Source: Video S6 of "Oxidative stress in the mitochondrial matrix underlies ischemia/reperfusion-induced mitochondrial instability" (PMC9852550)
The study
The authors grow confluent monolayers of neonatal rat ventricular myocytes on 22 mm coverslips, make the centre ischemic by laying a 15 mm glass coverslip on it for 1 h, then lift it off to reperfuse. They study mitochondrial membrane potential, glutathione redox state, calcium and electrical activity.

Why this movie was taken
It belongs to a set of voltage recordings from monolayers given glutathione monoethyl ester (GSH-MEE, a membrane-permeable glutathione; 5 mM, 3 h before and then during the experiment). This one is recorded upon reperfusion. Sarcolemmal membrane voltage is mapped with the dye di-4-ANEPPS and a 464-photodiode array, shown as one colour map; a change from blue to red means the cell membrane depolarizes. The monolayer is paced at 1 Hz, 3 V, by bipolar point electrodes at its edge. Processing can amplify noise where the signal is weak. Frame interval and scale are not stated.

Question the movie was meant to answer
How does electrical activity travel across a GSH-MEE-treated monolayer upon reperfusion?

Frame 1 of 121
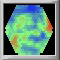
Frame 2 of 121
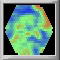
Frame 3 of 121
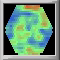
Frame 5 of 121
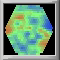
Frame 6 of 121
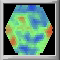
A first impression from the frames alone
A slow inward-to-outward activation track that repeats at the same site. In frames 1-5 a small depolarized spot moves in steps from the inner right flank toward the lower right rim, where the strong front appears in frame 5. A matching spot recurs at nearly the same place whenever the front is on the upper right rim (frames 7, 18, 35, 62, 83, 93, 103, 114), while the rim beside it is polarized. When that rim depolarizes (frames 38, 59, 117) a small polarized island sits there. By eye it covers ground several times more slowly than the rim wave. The fixed place and phase argue against random noise. Inference: partly recovered border myocytes conduct slowly enough to provide the return limb of a microreentrant circuit, as expected for poorly coupled or partly depolarized tissue.

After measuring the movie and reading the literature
Slow outward wave track at a reperfused border
In one heart-cell sheet recorded after simulated ischemia, a slow electrical wave ran outward along the same strip beside the silent centre in all 22 cycles of a self-sustained rhythm; whether that strip closes a small re-entry loop is likely but not proven.

The first reader saw a depolarized spot creep from the inner right flank to the lower right rim, again and again. It does. The monolayer ignores the 1 Hz pacing and runs at one rhythm of 5.33 frames, about 178 ms if the frame interval equals that of Videos S4 and S5, which is not stated. In 22 of 22 cycles the flank fires in order from (38,34) to (46,40), against 2 of 22 on a line through the centre. Relative to the right corner the delays are 0.13, 0.23, 0.42, 0.59 and 0.71 cycle at successive sites, with limits of about 0.02. Shuffling elements destroys the order. The spot is 2.4 times slower than the top and left rim but only 1.5 times slower than the nearby upper right rim, less than 'several times'. One of the listed frames, 93, does not show it.

Leakage of light from the bright rim does not explain it. The flank signal is larger than that at a neighbouring rim site and out of phase with it, and twelve models that fill the interior from the rim explain at most 16% of it. The two dim first steps at (38,30-32) may be leakage, so where the track begins is unknown.

Is it the return limb of a small circuit? Not proven. On rings of three elements or more in the flank, phase usually makes one full turn per cycle (78 of 88 rings at radius 3, 21 of 21 at radius 4), but at radius 2 most rings show none. One centre winds in 7 of 7 time windows, while others nearby do not. And 8 of 12 passive models give the same winding. The perimeter carries two turns, so the track may be only a slow branch of fronts circling the silent zone.

'Partly recovered border' is also only partly supported. The innermost track sites follow pacing weakly in S5 and follow the rhythm strongly in S6, but just 1 of 25 flank elements was below the same cut-off in S5: most of the flank already conducted. Slowness relative to the rim appears in S5 and is unchanged in S6. This assumes one monolayer. The cause of slow conduction was not tested.

The paper calls S6 'wavelets and reentry' and says reperfusion reentry persists with GSH-MEE. Border mini-reentry in recovering rat monolayers is known (PMC3174161). What remains new is a measured, fixed slow track in one recording.

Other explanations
1. Amplified noise (the authors' warning for the S5 centre): rejected for the track, 22/22 cycles against 2/22 in the centre. Under 1%.
2. Optical spread or smoothing of rim signal: fails for the track (12 passive-fill models, R2 at most 0.16; amplitude), but could make the dim first steps at (38,30-32). About 5% for the whole track, about 50% for those steps.
3. Slow border branch of fronts that circle the whole silent zone, with no independent microreentry: serious. Perimeter winding is 2, and rim data alone (depth 3-4) imply one turn in the flank. Against: the lower flank is activated outward, away from the centre. About 30%.
4. Focal source in the inner flank or centre feeding the track: outward spread fits and the dim entry hides the origin; large rings that wind argue against it as the only mechanism. About 8%.
5. Motion artefact: no contraction record, so not testable; ordered delays in every cycle make it unlikely. About 3%.

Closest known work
Nearest opened: PMC3174161 (Biktashev, Biktasheva, Sarvazyan 2011; passages): theory built on rat myocyte monolayers in which mini-reentries arise in poorly coupled layers of a recovering ischemic border, spread to better coupled tissue, and spirals drift with the border and pin. Same: border microreentry on reperfusion feeding outer tissue. What is left as new: a measured slow track, fixed for 22 cycles, in one coverslip-ischemia monolayer with GSH-MEE, and its delays.
PMC9852550 (source, opened): same movie; names wavelets and reentry, does not map them in what I read.
PMC6130777 (opened, passages): ectopic waves from edges of depolarized regions in rat monolayers; focal, not reentrant.
PMC4452796 (not opened, search opening only): reentry in rat monolayers, no ischemia.
Source refs 7 and 11 (regional uncoupling with slow conduction and reentry; coverslip reperfusion reentry) did not come up in the searches and may show similar maps; known only through the source's description.

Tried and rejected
Noise (shuffle, quarters, single cycles). Passive optical spread (12 fill models): fails for the track but reproduces the winding in 8 of 12, so my earlier claim of a rotor was narrowed. Circuit around the lower core alone: winding unstable. Second-harmonic phase as a propagation test: 0.6-4 SE on the inner track, not decisive. Singularities in the low-SNR centre and at the display edge: ignored. Not runnable: conduction in mm/s (no scale or interval), a second reperfusion monolayer, mitochondrial potential at the track. Failed scripts: checks.

